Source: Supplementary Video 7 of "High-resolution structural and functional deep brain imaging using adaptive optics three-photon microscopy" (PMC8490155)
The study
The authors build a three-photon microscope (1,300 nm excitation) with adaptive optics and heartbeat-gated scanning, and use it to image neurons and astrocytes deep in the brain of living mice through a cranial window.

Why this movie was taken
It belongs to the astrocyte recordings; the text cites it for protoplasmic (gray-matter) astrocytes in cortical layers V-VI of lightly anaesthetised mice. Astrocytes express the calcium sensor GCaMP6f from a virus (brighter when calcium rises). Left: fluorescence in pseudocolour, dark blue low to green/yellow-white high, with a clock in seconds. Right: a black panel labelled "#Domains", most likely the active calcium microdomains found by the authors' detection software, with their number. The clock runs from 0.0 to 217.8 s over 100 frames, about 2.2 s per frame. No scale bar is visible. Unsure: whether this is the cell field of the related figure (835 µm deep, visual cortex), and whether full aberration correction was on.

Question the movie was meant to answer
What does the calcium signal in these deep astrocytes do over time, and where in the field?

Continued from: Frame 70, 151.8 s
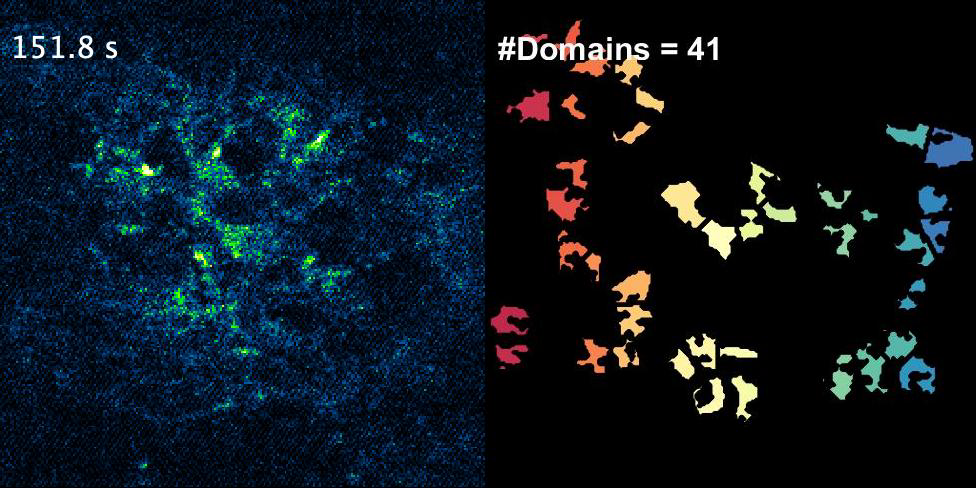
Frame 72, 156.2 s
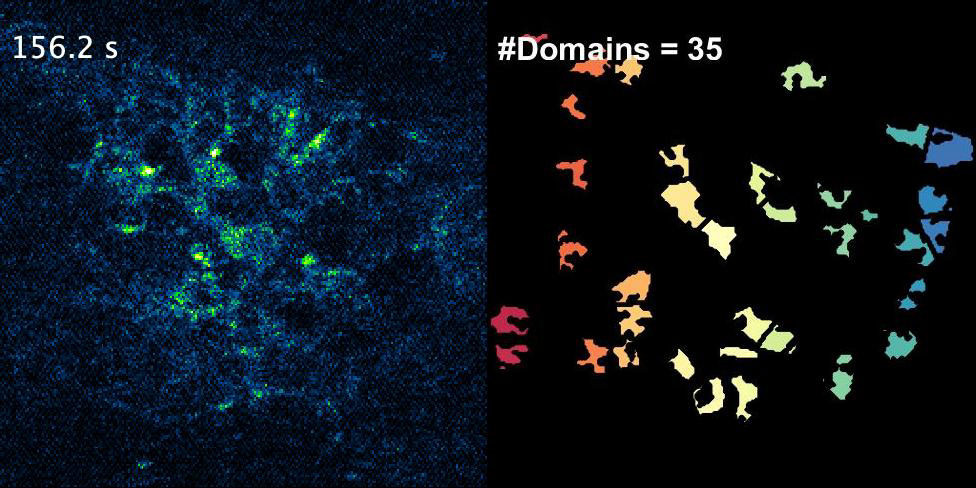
The loss of active sites resumes across the astrocyte network, while calcium persists along the axis from the second soma toward the brightest one. Recruitment still leads at 154.0 s, when two adjoining lower-field domains over the third soma and one upper domain lift the count from 41 to 44. The third soma is still dim, so these flags do not yet report a visible rise. At 156.2 s ten end together and only one begins, leaving 35. Most losses are in the upper field and along the near side, with others in the lower field and beside the second soma. This scatter fits a waning shared input, but domains near threshold could be tipped together by noise or focus, and some may return.

The second soma stays flagged. The stretch toward the brightest soma dims yet remains active as a process adjoining its upper end joins, perhaps through local calcium or IP3 spread. The spots below regroup into a ring without outlines, supporting repeated release there. A compact process spot beyond the second soma is also bright but unflagged, so the count again overstates the decline.

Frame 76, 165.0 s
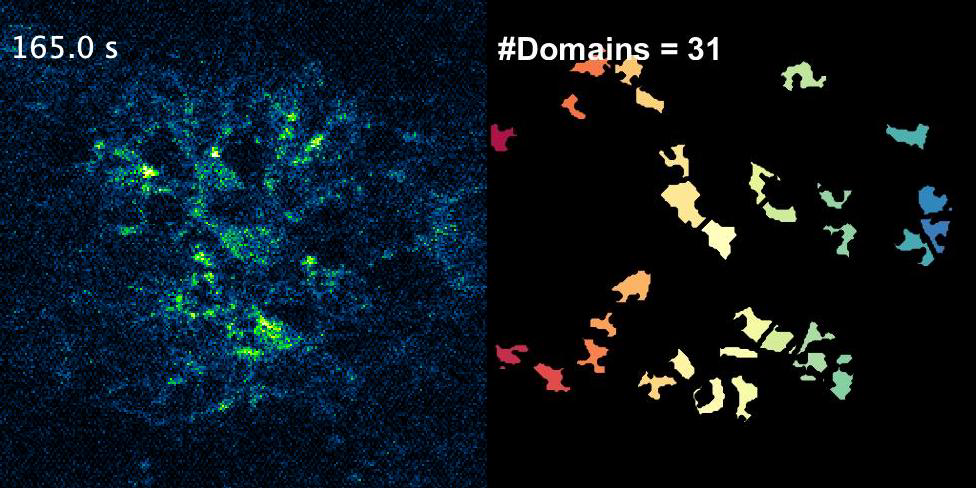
The third soma, the compact body below the second soma, now builds a second and stronger calcium rise while outlying activity keeps receding. Dim at 156.2 s, it begins to brighten at 158.4 s and roughly doubles by 162.8 and 165.0 s, some 50 s after its brief transient near 112 s. The two adjoining domains over it have been flagged since 154.0 s, just before the visible rise, so several IP3-dependent release sites may be summing into a somatic event. Processes on its far-edge side join the active set at 162.8 s, after this rise begins, which fits outward spread; fluorescence there stays weak, so shared input remains possible.

The count slips from 35 to 31 without rebounding, so the drop at 156.2 s was probably not just one-frame flicker. Losses are staggered along the near side and far edge, yet the haze in the middle of the far edge strengthens within domains still flagged. The ring below the second soma breaks up again, while that soma stays flagged.

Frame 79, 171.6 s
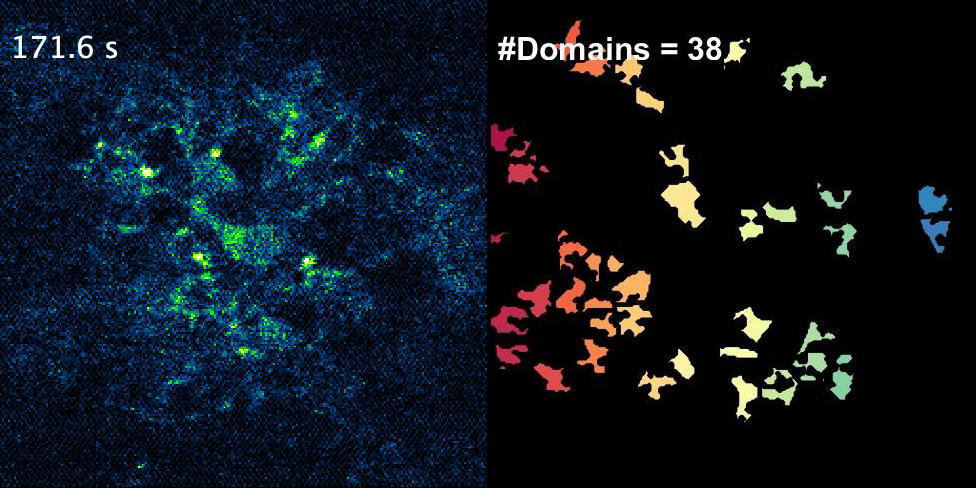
Calcium activity in the lower field is relocating from the third soma to a patch of dim near-side processes, where recruitment now outpaces recovery. The third soma's strong rise is already waning: it dims from 167.2 s and one of its two domains is off by 171.6 s, consistent with pumps overtaking a burst of release.

In the near-side patch, flags gather at 167.2 and 169.4 s and then come on in a group at 171.6 s, when nine domains start in one frame, most of them near-side, and the count jumps from 31 to 38. Two of the flags at 167.2 s, including the one near the edge, are domains back after one missing frame, so the patch fills in around sites already active on both sides and a single outward front is unlikely. So many onsets together fit a shared input better than stepwise diffusion. GCaMP6f over the patch has risen only slightly by 171.6 s, so threshold crossings could contribute.

The second soma loses its long-lasting flag at 169.4 s, yet brightens slightly by 171.6 s, so the lost flag does not show recovery. A compact process spot beyond it also brightens without an outline.

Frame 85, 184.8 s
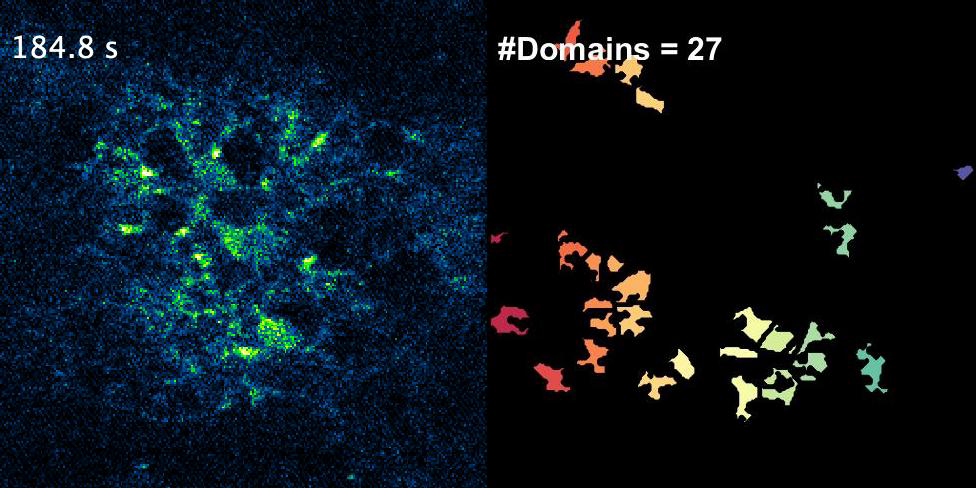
Calcium rises together across the lower field before contracting, and the third soma fires its third transient as most of the upper network recovers. In the near-side patch the many flagged processes brighten together at 176.0–178.2 s and fall from 180.4 s; a near-side process jumps at 176.0 s and the second soma brightens to 178.2 s, both unflagged. This near-coincidence in separate places fits a shared input better than spread from one site, although the image as a whole is slightly brighter in these frames.

The third soma's second domain returns at 173.8 s, and GCaMP6f there climbs from 178.2 s to a strong peak at 182.6 s, about 18–20 s after the previous one, then dims slightly. Repetition at one site fits internal stores refilling and releasing again while IP3 stays raised. A process bordering it flares at 178.2 s, before that peak, so release may start in the branch or both may share an input. A domain toward the far edge joins at 176.0 s, too early to be a consequence of the peak.

The count holds at 41, then falls to 32 at 182.6 s, when nine domains end in one frame, and to 27 as the long-active stretch between the somata drops out. The near-side patch keeps most of its outlines although its signal is falling.

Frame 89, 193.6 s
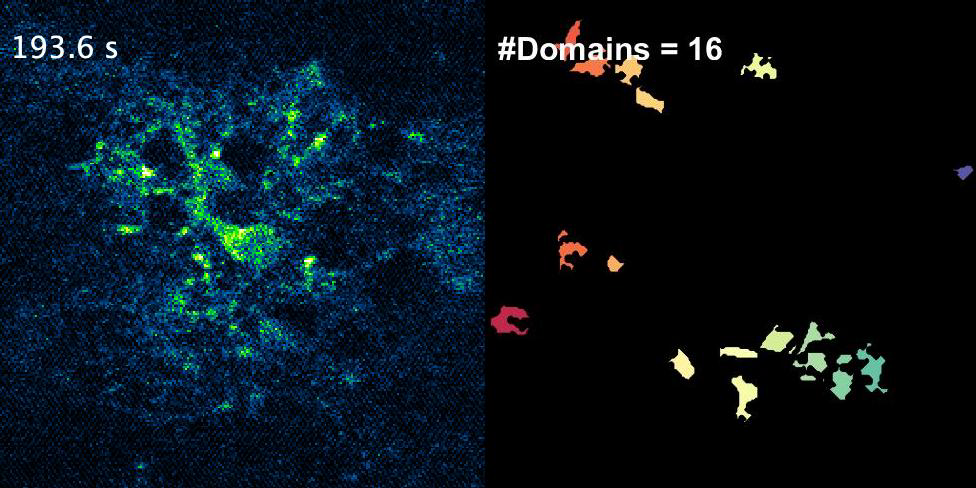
Calcium activity is shifting from the lower field back toward the second soma. In the near-side patch, calcium recovers from its margins inward: four outer domains end at 187.0 s, another nearby at 189.2 s and the remaining core at 191.4 s. This order suggests that pumps bring weaker outlying processes below threshold first; two domains reappear by 193.6 s, so some may be hovering there.

The third soma and its bordering process dim from 189.2 s, consistent with their latest burst ending, though one of the soma's two domains is still flagged at 193.6 s. A two-part domain toward the far edge, last flagged at 180.4 s, returns at 187.0 s and persists, so renewed local release there is as likely as outward spread.

The second soma and the process above it brighten strongly by 193.6 s without a flag, suggesting renewed release, although a slight focus shift could contribute. The fall from 27 domains to 16 therefore probably overstates network recovery.

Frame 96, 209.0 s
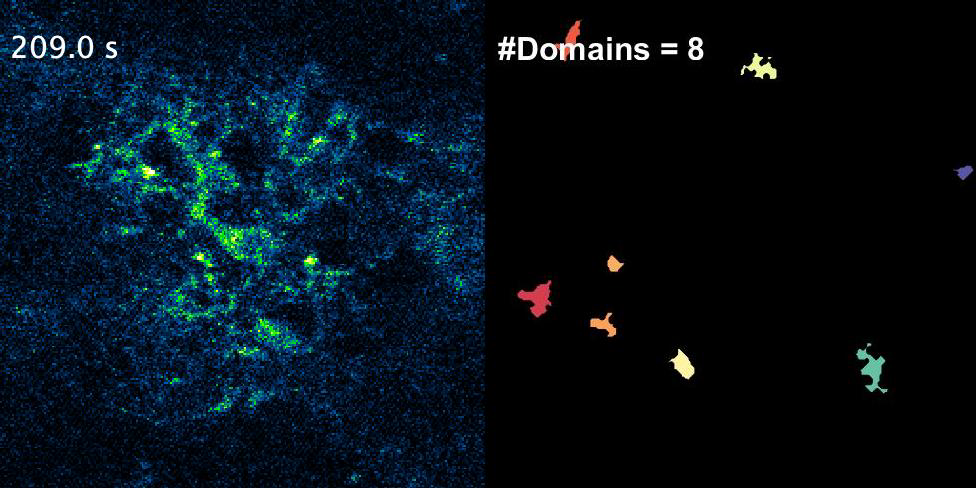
The second soma completes a strong somatic calcium transient as the network's detected activity runs down. Soma and the thick process above it climb together and peak at 198.0 s, then fade through 206.8 s. Neither clearly leads at this sampling, so the transient may begin anywhere in the soma and main process. Nearby process spots stay bright, so release followed by pump-driven recovery fits better than a focus shift. The detector flags neither soma nor process.

Recruitment briefly lifts the count to 18 at 198.0 s: near-side domains join in steps around survivors, and two adjoining ones switch on in the far lower corner. Both neighbourhoods then lose domains, and by 209.0 s only eight scattered ones remain, suggesting that local release no longer sustains most sites.

The recovery is uneven. A process at the upper far edge climbs from about 196 s, peaks at 204.6 s and then dims. By 209.0 s the third soma brightens a fourth time, more weakly, along with processes beneath it, all unflagged. Stores there may be releasing again, but one frame cannot exclude a focus change.

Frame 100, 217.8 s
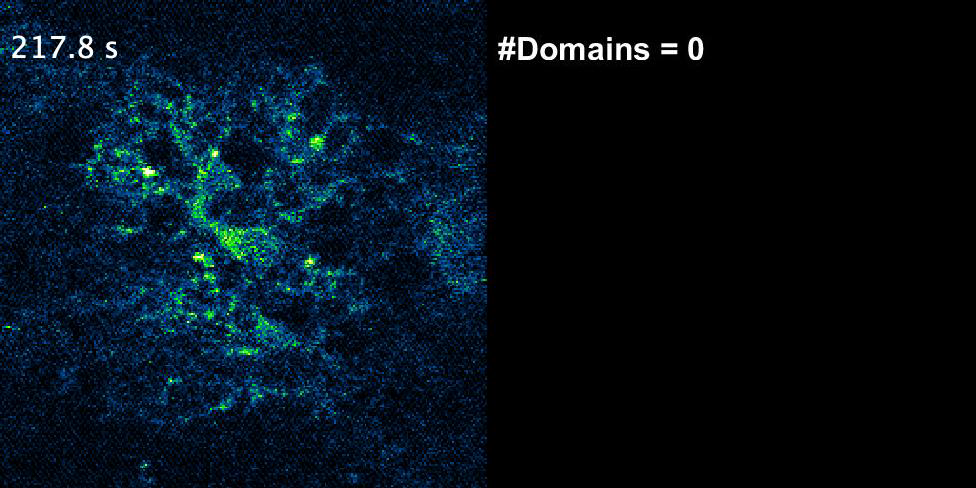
The last detected calcium microdomains switch off, but the network is not shown to return to rest: the count falls from 8 to 5, 2 and then 0 at 215.6 s, while GCaMP6f signal persists in the second soma and many processes. The endings are scattered and staggered, which fits site-by-site pump-driven recovery. However, the count is zero at both ends of the recording, so the detector may also be losing sensitivity at its time limits. It also seems to follow change rather than level: about half of the domains are now brighter than when they were flagged.

The third soma's fourth brightening lasts through 211.2 s and then eases only partly, so a weaker release is now more likely than a one-frame focus change. The second soma, its main process and their branches hold an almost steady signal well above the starting level, which suggests a calcium plateau rather than new discrete events.

Over the whole recording, calcium rises arise in scattered, recurring microdomains with differing onsets and durations, sometimes clustered as if by shared input, and no single wave visibly crosses the network.

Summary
Protoplasmic astrocytes signal through calcium, which in other work comes largely from IP3-driven release in the endoplasmic reticulum [PMC12293227] and is cleared by pumps. Here GCaMP6f begins with one bright soma, two dimmer ones and no active domain (0.0 s). Scattered microdomains then switch on in processes, reaching 16 at 37.4 s. After turnover and relocation, activity broadens from about 60 s to 52 domains at 114.4 s. A thin lower-field arc joins at 99–103 s and breaks up by 116.6 s. Renewal and recovery balance until about 130 s. Nine domains end at 136.4 s, but four return in the next frame; ten end at 156.2 s, mostly lastingly. Nine start together at 171.6 s, mainly in near-side processes that brighten together at 176–178 s, and nine end together at 182.6 s. The third soma, below the second, fires at 112.2, 163–165 and 182.6 s, and more weakly around 209–211 s. The second soma peaks at 198.0 s. The count reaches zero at 215.6 s, but many processes are brighter than at the start, so rest has not returned.

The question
The movie answers this partly. Calcium rises and falls in many small, recurring domains, mainly in processes, with more prolonged activity around the second soma and discrete somatic transients in the second and third. Sites spread from around the somata at 79.2 s to much of the field at 127.6 s, then become sparser and shift partly to the lower field by 165.0 s. No single wave visibly crosses the network, as in anaesthetised rat cortex, where astrocytes showed spikes of about 25 s and plateaus of minutes without intercellular waves [PMC387267]. Flagged domains do brighten on average, so the detector reports real change, but it follows change rather than level: it misses the second soma's peak at 198.0 s, many single-frame dropouts are probably threshold crossings, and zero domains at 217.8 s coincide with a bright network. Cell borders, axial focus and stimulus timing are unknown.

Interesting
First, GCaMP6f in the branching network around the second soma grows from faint at 0.0 s to extensive at 217.8 s, while the first soma's body dims and a compact spot on its edge stays nearly constant. The branches keep the same outlines, the dark gaps stay in place and background does not rise with them in most of the field, so a slow calcium plateau in one cell is plausible, perhaps with changing arousal. Confidence is moderate at best, because slight axial drift remains possible; co-imaging a calcium-insensitive fluorophore and recording pupil or EEG would test it.

Second, the third soma brightens four times, at intervals of roughly 50, 20 and 28 s, with stores perhaps refilling and releasing again. Repetition is fairly certain, the mechanism is not. In mice lacking the IP3 receptor IP3R2, where events are greatly reduced but small microdomain events persist [PMC12293227], the somatic bursts should disappear first.

Third, separated domains sometimes change together. Many of the apparent bursts (74.8, 90.2, 136.4 s) shrink once one-frame dropouts are set aside and are then within chance, but the onsets at 171.6 s and endings at 156.2 and 182.6 s exceed it. A shared input is possible; noradrenaline is a candidate, since it raises astrocyte calcium through α1 receptors [PMC7947346], but confidence is low, because frame-wide noise or focus could contribute. A noradrenaline sensor with adrenergic blockade would test it.

